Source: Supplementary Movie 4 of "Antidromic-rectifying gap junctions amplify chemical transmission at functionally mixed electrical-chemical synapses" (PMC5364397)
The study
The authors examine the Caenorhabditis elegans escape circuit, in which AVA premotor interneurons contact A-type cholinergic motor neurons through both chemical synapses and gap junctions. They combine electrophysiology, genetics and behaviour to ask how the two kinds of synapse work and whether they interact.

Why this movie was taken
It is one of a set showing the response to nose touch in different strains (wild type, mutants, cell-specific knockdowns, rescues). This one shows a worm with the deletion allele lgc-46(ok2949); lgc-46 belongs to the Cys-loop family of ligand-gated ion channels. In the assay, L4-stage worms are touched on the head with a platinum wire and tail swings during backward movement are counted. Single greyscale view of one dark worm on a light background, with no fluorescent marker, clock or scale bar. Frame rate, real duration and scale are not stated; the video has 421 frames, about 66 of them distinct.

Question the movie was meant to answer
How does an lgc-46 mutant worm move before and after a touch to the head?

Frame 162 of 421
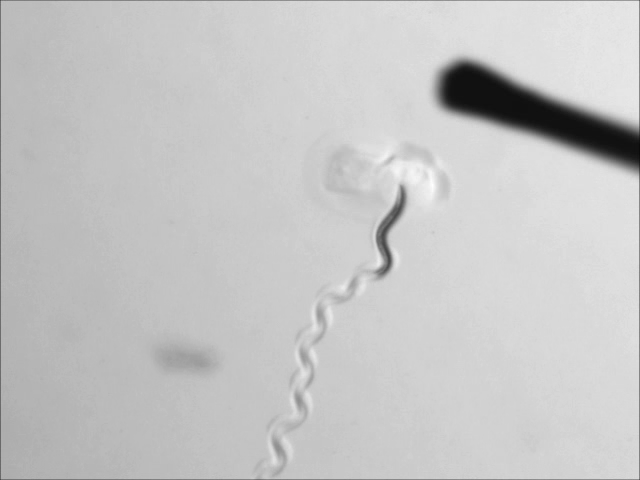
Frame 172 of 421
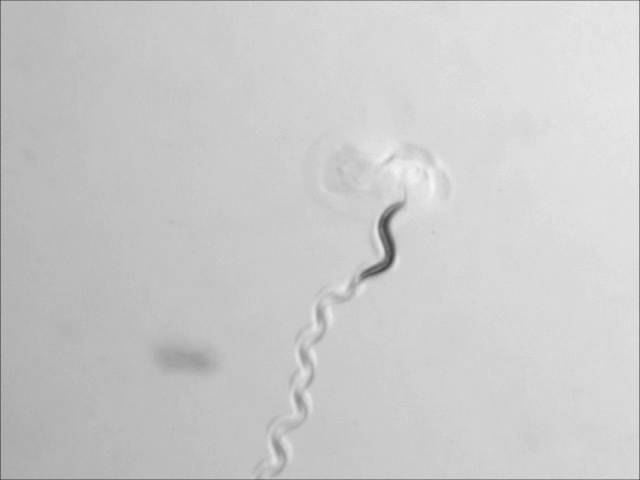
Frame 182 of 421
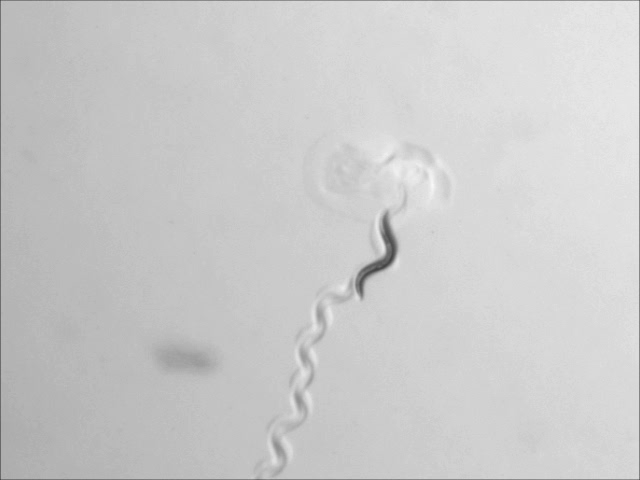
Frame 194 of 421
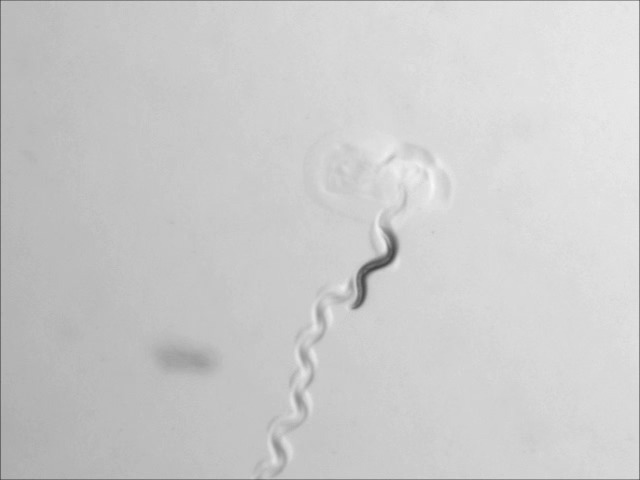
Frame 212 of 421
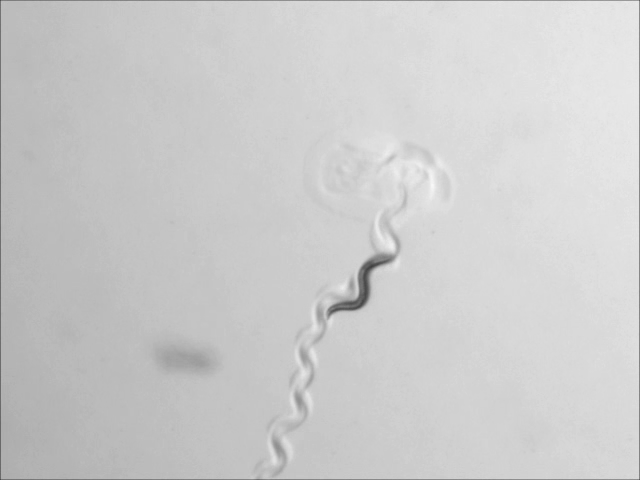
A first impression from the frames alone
Escape is cut short in duration while backing pace and tail alternation look intact. In the frames, the lgc-46 worm backs by roughly a seventh to a sixth of a body length per ten frames from 162 to about 212. That is faster than its own forward crawl of about a tenth. Its two clear tail swings alternate properly and their bends hold on the agar. It then stops after a partial third swing, about 0.85 body length in total, whereas the notes give about 2.4 lengths for the wild-type companion. The loss therefore looks like persistence of backward drive, not failed initiation or weak, uncoordinated waves. Established: AVA excites A-type motor neurons through chemical and electrical synapses. Known from other work: LGC-46 restrains acetylcholine release at motor neuron terminals, and losing that restraint does not obviously predict a shorter reversal. Inference: LGC-46 may help prolong A-type excitation or AVA activity, perhaps on the receiving side of the AVA synapse.

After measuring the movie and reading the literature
Mutant worm's escape is shorter and also slower
In the one worm filmed for each strain, both worms carrying a deleted LGC-46 receptor gene backed away from a head touch for about half as long as the normal worm, with properly alternating bends but also more slowly, so the loss is mostly, not purely, one of duration.

What is missing comes first: there is one worm per strain, the touch is not calibrated and the capture rate is not stated. None of this can be repaired from the files, so what follows describes six worms.

A worm touched on the head normally backs away in a long series of bends. The question was whether the lgc-46(ok2949) worm stops early while backing at a normal pace.

The early stop is real. I measured the worm once per image update (every 10 file frames in all six movies). The ok2949 worm backs for six updates over 0.68 body length. The second deletion worm, ok2900, backs for seven. The wild-type worm takes 13 updates over 1.69 lengths and the rescued worm 15 over 2.17. Curvature maps show clean tail-to-head waves and proper alternation. Backing is faster than the mutant's own forward crawl, as the reader said.

The intact pace is not supported. The reader compared backing with the mutant's own forward crawl; the fair comparison is backing in controls. Over the first five updates ok2949 covers 0.122 lengths per update against 0.173 in wild type and 0.193 in the rescue, though forward speeds are nearly equal. It is slower than wild type in six of six matched updates, and three of three lgc-46 loss worms are slower early. Against this, wild-type backing slows with time, so over the whole reversal ok2949 keeps 87% of wild-type pace but only 46% of its duration; its half-cycle times overlap wild type; and in pixels the early gap is smaller, 11.8 against 14.5. Duration is the larger loss, but not the only one.

The A-type-specific lgc-46 knockdown splits the other way: about half the pace with nearly wild-type length (13 updates, or about 10 if the slow tail-end is excluded, against 12). It argues against persistence being set only by LGC-46 on A-type neurons, but it is a single worm.

The source paper already plots the reduced escape: about 2.5 tail swings in ok2949 against 5.5 in wild type, rescued, 100 per group (Fig. 8a). It also gives the reader's mechanism: LGC-46 as receiving-side receptor, with slow currents lost and restored by A-type expression (Fig. 4). I found no split of speed from duration. The nearest other paper opened, PMC5780044, links A-type activity and AVA input to velocity and maintenance of reversals. PMC5102579 places LGC-46 on motor neuron terminals, with normal locomotion in the same alleles; this movie cannot settle the site.

Seen: a short, coordinated, initially slower reversal. Inferred: weaker AVA drive. Left as new: only whether low swing counts come from short or slow reversals in different strains.

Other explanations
1. Single-trial variation or an unequal touch. For: contact falls between sampled frames, and the wire and agar dents differ; one worm each. Against: two alleles agree, rescue is long, and the n=100 swing counts agree. About 20%; it more easily explains the pace differences and the A-MN contrast than the shortening.
2. Duration-only defect (first reader). For: 46% of duration against 87% of mean pace; half-cycles overlap WT; alternation clean. Against: slower than WT in 6 of 6 matched steps; 0 of 3 lgc-46 loss worms show intact early pace. About 10% as stated.
3. LGC-46 acting at motor neuron terminals. For: eLife 2016 localises it there as a presumed ACh-gated anion channel. Against: it reports prolonged evoked release and normal locomotion in the same nulls. Untested by this movie; about 5%.
4. Frame-rate, scale or tracking artefact. Against: same update interval, near-equal forward speeds in ok2949, WT and rescue, stable thresholds except the A-MN knockdown at 45. Different real capture rates cannot be excluded. About 5%.

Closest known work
Nearest: PMC5364397 (source, opened by passages): same alleles, fewer swings, postsynaptic LGC-46 on A-MNs. Left over: only the split of swings into pace and duration.
PMC5780044 (opened by passages): changing A-MN activity or AVA input alters velocity, propensity and maintenance of reversals; it cites Liu 2017 for prolonged evoked reversals. Same principle, so even the split is not new in kind; differs in genes (unc-2, unc-7).
PMC5102579 (opened by passages): same alleles; presynaptic LGC-46, prolonged evoked release, normal locomotion; no evoked reversal in the passages read.
PMC11460506 (opened): inhibitory ACh receptor gating touch reversals; no match for lgc-46.
PMC8570696, PMC5965667 (abstracts only): reversal length set through RIM or FLP-18.

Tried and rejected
Duration-only reading: not supported by matched early pace. Body-size scaling: gap persists, smaller, in pixels. Repeated frames: handled by one sample per 10 frames. Weaker bends: WT end-tail bends are larger, but RMS body bend in the first five steps overlaps (43 ok2949, 57 WT, 45 rescue), so no amplitude claim. Slower swing frequency in ok2949: half-cycles overlap WT, so no frequency claim. Tracking a check gave no output and a check failed; rerun as checks.

